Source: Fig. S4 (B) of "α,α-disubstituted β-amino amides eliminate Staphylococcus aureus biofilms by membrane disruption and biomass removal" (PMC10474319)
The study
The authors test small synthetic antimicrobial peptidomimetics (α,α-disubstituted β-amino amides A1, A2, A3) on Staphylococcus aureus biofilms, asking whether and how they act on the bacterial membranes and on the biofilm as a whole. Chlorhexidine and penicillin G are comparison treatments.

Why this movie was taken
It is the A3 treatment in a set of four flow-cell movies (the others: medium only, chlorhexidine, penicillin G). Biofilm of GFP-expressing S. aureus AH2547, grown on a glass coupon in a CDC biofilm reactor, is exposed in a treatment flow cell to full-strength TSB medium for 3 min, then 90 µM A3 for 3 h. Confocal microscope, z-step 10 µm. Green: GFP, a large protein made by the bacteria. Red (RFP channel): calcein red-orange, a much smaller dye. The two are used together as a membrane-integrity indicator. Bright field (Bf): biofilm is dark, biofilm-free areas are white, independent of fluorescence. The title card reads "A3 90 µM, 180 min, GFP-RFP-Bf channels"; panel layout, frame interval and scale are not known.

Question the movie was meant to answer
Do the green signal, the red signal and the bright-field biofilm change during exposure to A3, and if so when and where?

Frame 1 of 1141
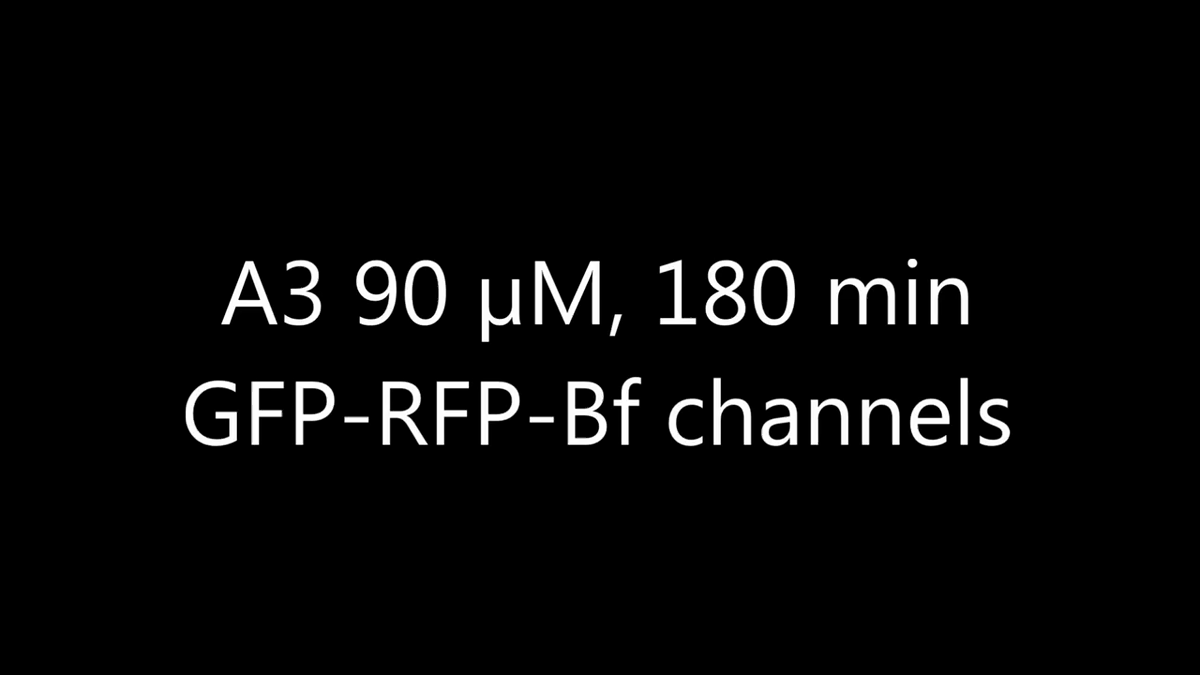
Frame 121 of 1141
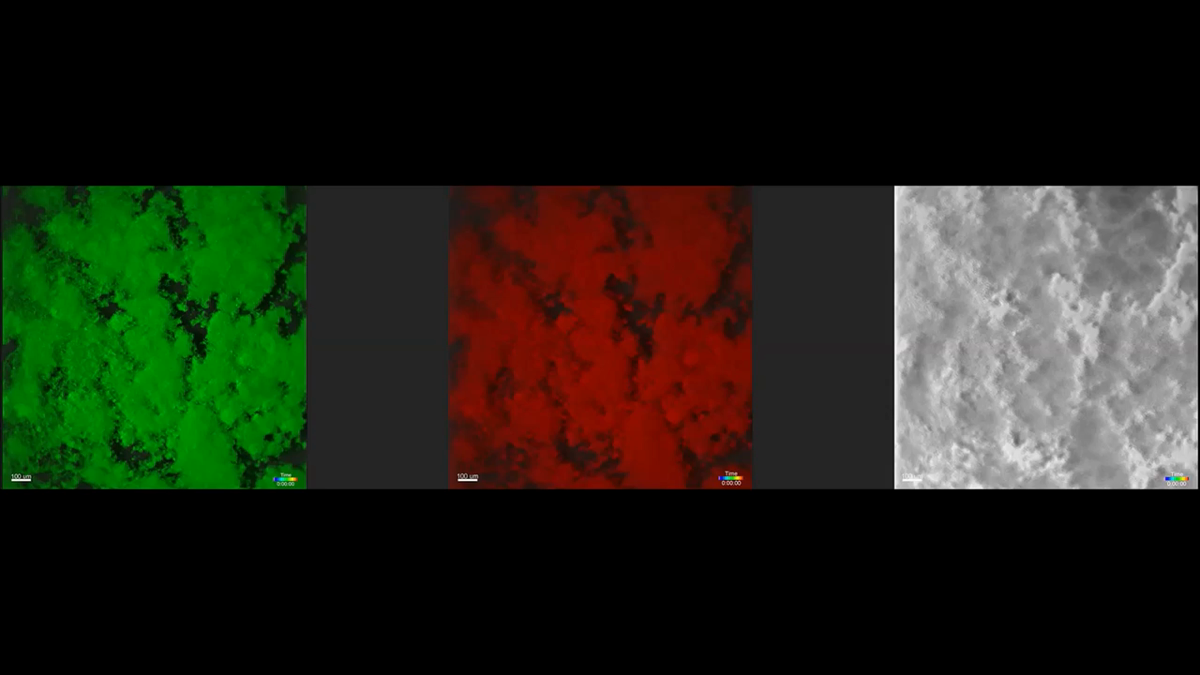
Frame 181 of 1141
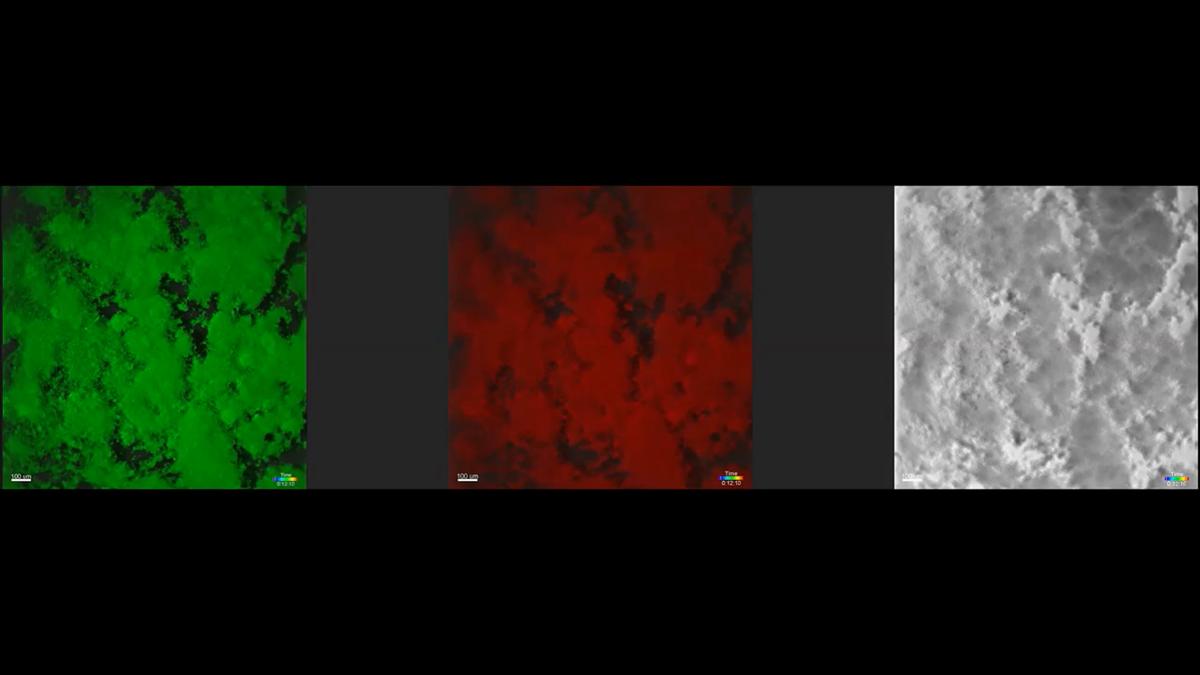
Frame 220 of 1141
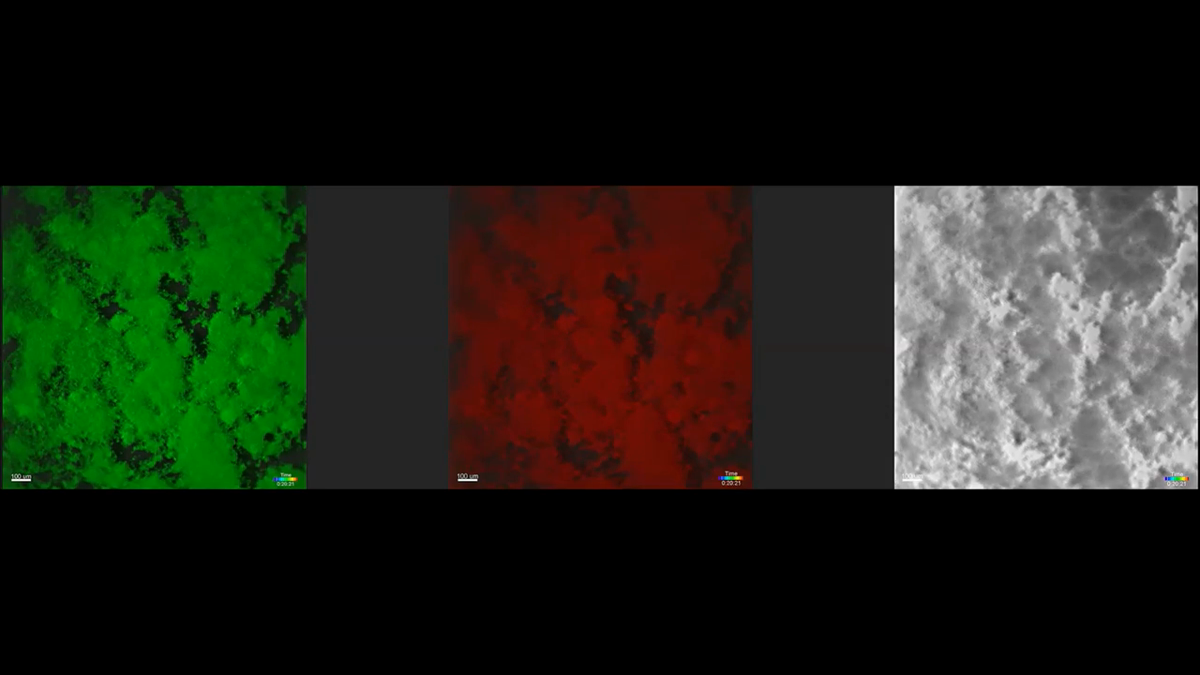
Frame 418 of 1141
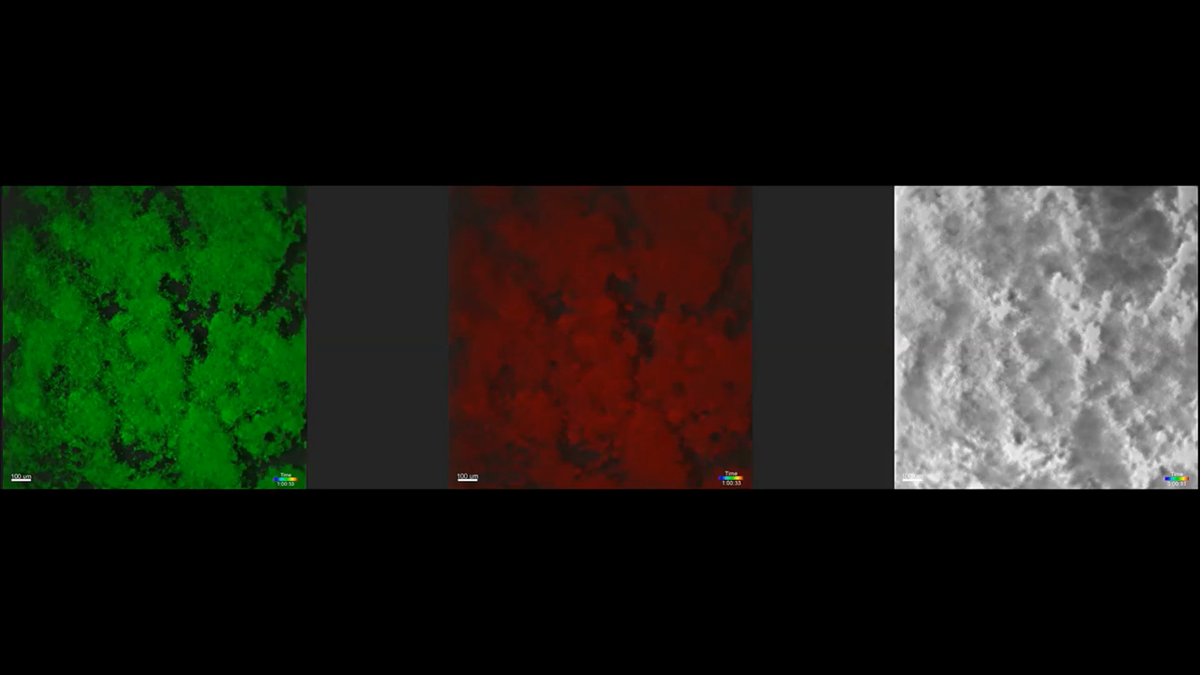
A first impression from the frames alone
Early sheet-wide step: calcein falls, GFP dips slightly and biomass darkens together, then stops. Seen: between about 10 and 17 min calcein drops to about two thirds of its start, GFP only to about nine tenths, and the biomass darkens while gaps stay light. The change then levels off. By the notes, its midpoint falls within about three minutes everywhere, and it is absent from medium-only and penicillin but weaker in chlorhexidine. Known: membrane lesions can pass a small dye and retain a protein of about 27 kDa. Inference: A3 opens a limited, size-selective leak that halts, and cytoplasm or matrix condenses briefly, for example through water loss, coagulation or A3-driven aggregation of polyanions. Loss through stable pores should not stop at a third, so lesions may reseal, only a subset of cells may empty fully, or the dye may sit in two pools. Dye quenching on depolarisation and altered illumination remain possible.

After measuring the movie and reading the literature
Drug empties dye early, before visible biofilm collapse
In the one recording of a staphylococcal biofilm given the drug A3, a small dye drops sharply at about 10-20 minutes while most of a larger green protein stays and the dense cell mass turns darker, well before the fading that the paper describes after 60 minutes; what causes the drop was not tested.

What could not be tested comes first. There is one A3 movie, no replicate, no single-label control and no marked time of drug arrival, so the cause of the event is inference.

The event itself is real in that movie. By the burnt-in clock green and bright field are almost steady until about 9.7 min. Then calcein, GFP and bright field change together. By 20 min biomass calcein is 0.67 of its start and GFP 0.91; dense biomass darkens by up to 16 grey levels while gaps stay level or brighten. The image does not shift or blur. A step is detected in 94 to 100 of 100 blocks, depending on channel.

Several points narrow the first reader's account. About 13% of the calcein had gone before the step; the step alone removes 25%, of which medium would lose 8%. Afterwards calcein declines at roughly the control rate, so 'then stops' means a return to background drift. The video refreshes most strongly every 30 frames, about six minutes, so neither minute-scale synchrony nor the order of channels is established.

Among the other movies, 0 of 2 without a membrane-active agent show the paired step, and 1 of 1 chlorhexidine movies shows a weaker, broader fall. Chlorhexidine counts partly against the favoured reading: there the excess losses of calcein and GFP over medium are alike, 4 and 5%, so the bias toward the small dye rests on A3 alone. Also in chlorhexidine, fluorescence loss is slightly greater where darkening is greater, as shading would predict, although darkening later continues with GFP flat.

The best reading, at about 55%, is that A3 arrives and causes a quick, partial, calcein-biased leak, with densification of cells or matrix. Dye dimming by pH or ions is the main rival. The size of the leak is uncertain: if GFP enters the red channel, as the late red/green ratio allows, 0.40 rather than 0.66 of the calcein remains. Resealing, a subset of cells and two dye pools cannot be told apart. A leak that arrests early is in any case known for antimicrobial peptides on vesicles.

The paper reports A3 fading after 60 min with both dyes simultaneous, and Fig. 6 shows only 0, 60, 120 and 180 min. Its ATP assay already indicates permeabilisation. What is left as new is an earlier, calcein-biased phase with darkening, in one field: an unreported refinement and a new case of a known kind. Replicate coupons with raw stacks and single-label controls would decide it.

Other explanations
1. Illumination, focus or display change (about 4%). Against: gaps level or brighter, graded with biomass, stable registration.
2. Darkened biomass shades the fluorescence (about 12%). Against in A3: less GFP loss where darkening is greater (rho +0.40), none for calcein. Against in CHX: bright field falls 6.3 more levels at 26-60 min while GFP is flat (0.999). For in CHX: more loss where darkening is greater (dG rho -0.25, dR rho -0.32).
3. Dimming by pH, ions or depolarisation without leakage (about 22%, may coexist). GFP is pH-sensitive (established knowledge); not testable here.
4. Medium switch or other flow-cell event (about 7%). Against: absent in vehicle medium and Pen G; only one A3 run, and the switch time is not marked.
5. Bleaching or spontaneous dye loss: explains the slopes before and after, not the step.
6. Sheet contraction: displacement about 0.2 px, but gap fraction rises from 10.3 to 12.0%, which could be edge dimming or slight retreat. Densification within cells or matrix stays possible and untested.

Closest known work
Nearest: PMC10474319 (source; opened): same movie; reports permeabilisation and late joint fading. Left as new: the 10-20 min timing, the calcein bias in A3 and the darkening, in one movie.
PMC12415194 (opened): antimicrobial peptide leakage from vesicles is a burst that declines or stops before the contents are gone. Same kinetic form; differs in being vesicles and another agent. It makes an arrested leak unsurprising.
PMC11292251 (opened): oligoarginine on single calcein-loaded E. coli; lag, then loss within minutes. No GFP, no biofilm.
PMC7700140 (opened): flow-cell biofilms under chlorhexidine products with PI/SYTO 9, tens of minutes. No calcein/GFP pair.
PMC6338858 (not opened, abstract only): LL-37 rigidifies E. coli cytoplasm; a lead.
Two ids tried for earlier biofilm dye-loss work were not in the open collection, so earlier reports cannot be ruled out.

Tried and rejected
Withdrawn on re-check: my earlier statements that fluorescence precedes darkening by five minutes in CHX and that A3 blocks step within about one minute. The CHX block midpoints (18.3-19.1 and 23.2-24.4 min) sit on key frames near frames 211 and 241, and CHX darkening continues past the window used. Only the later CHX dissociation (26-60 min) is kept.
Rejected as sole cause: illumination, drift, defocus, bleaching. Disfavoured: shading, contraction.
No strong spatial front: weak x-trend only (rho -0.24 to -0.28), within codec timing limits.
Bleed-through: band-pass red/green correlation is above 0.9 early in every movie, so it does not discriminate; only an upper bound was obtained.
CHX step fit is much weaker than A3 (calcein residual 13 vs 62, width 3.7 min; GFP 9 vs 27). Automated 'steps' in medium and Pen G red are broad bends with the width at its limit.
The middle panel of the a check plot is unreadable; ratios come from a check.

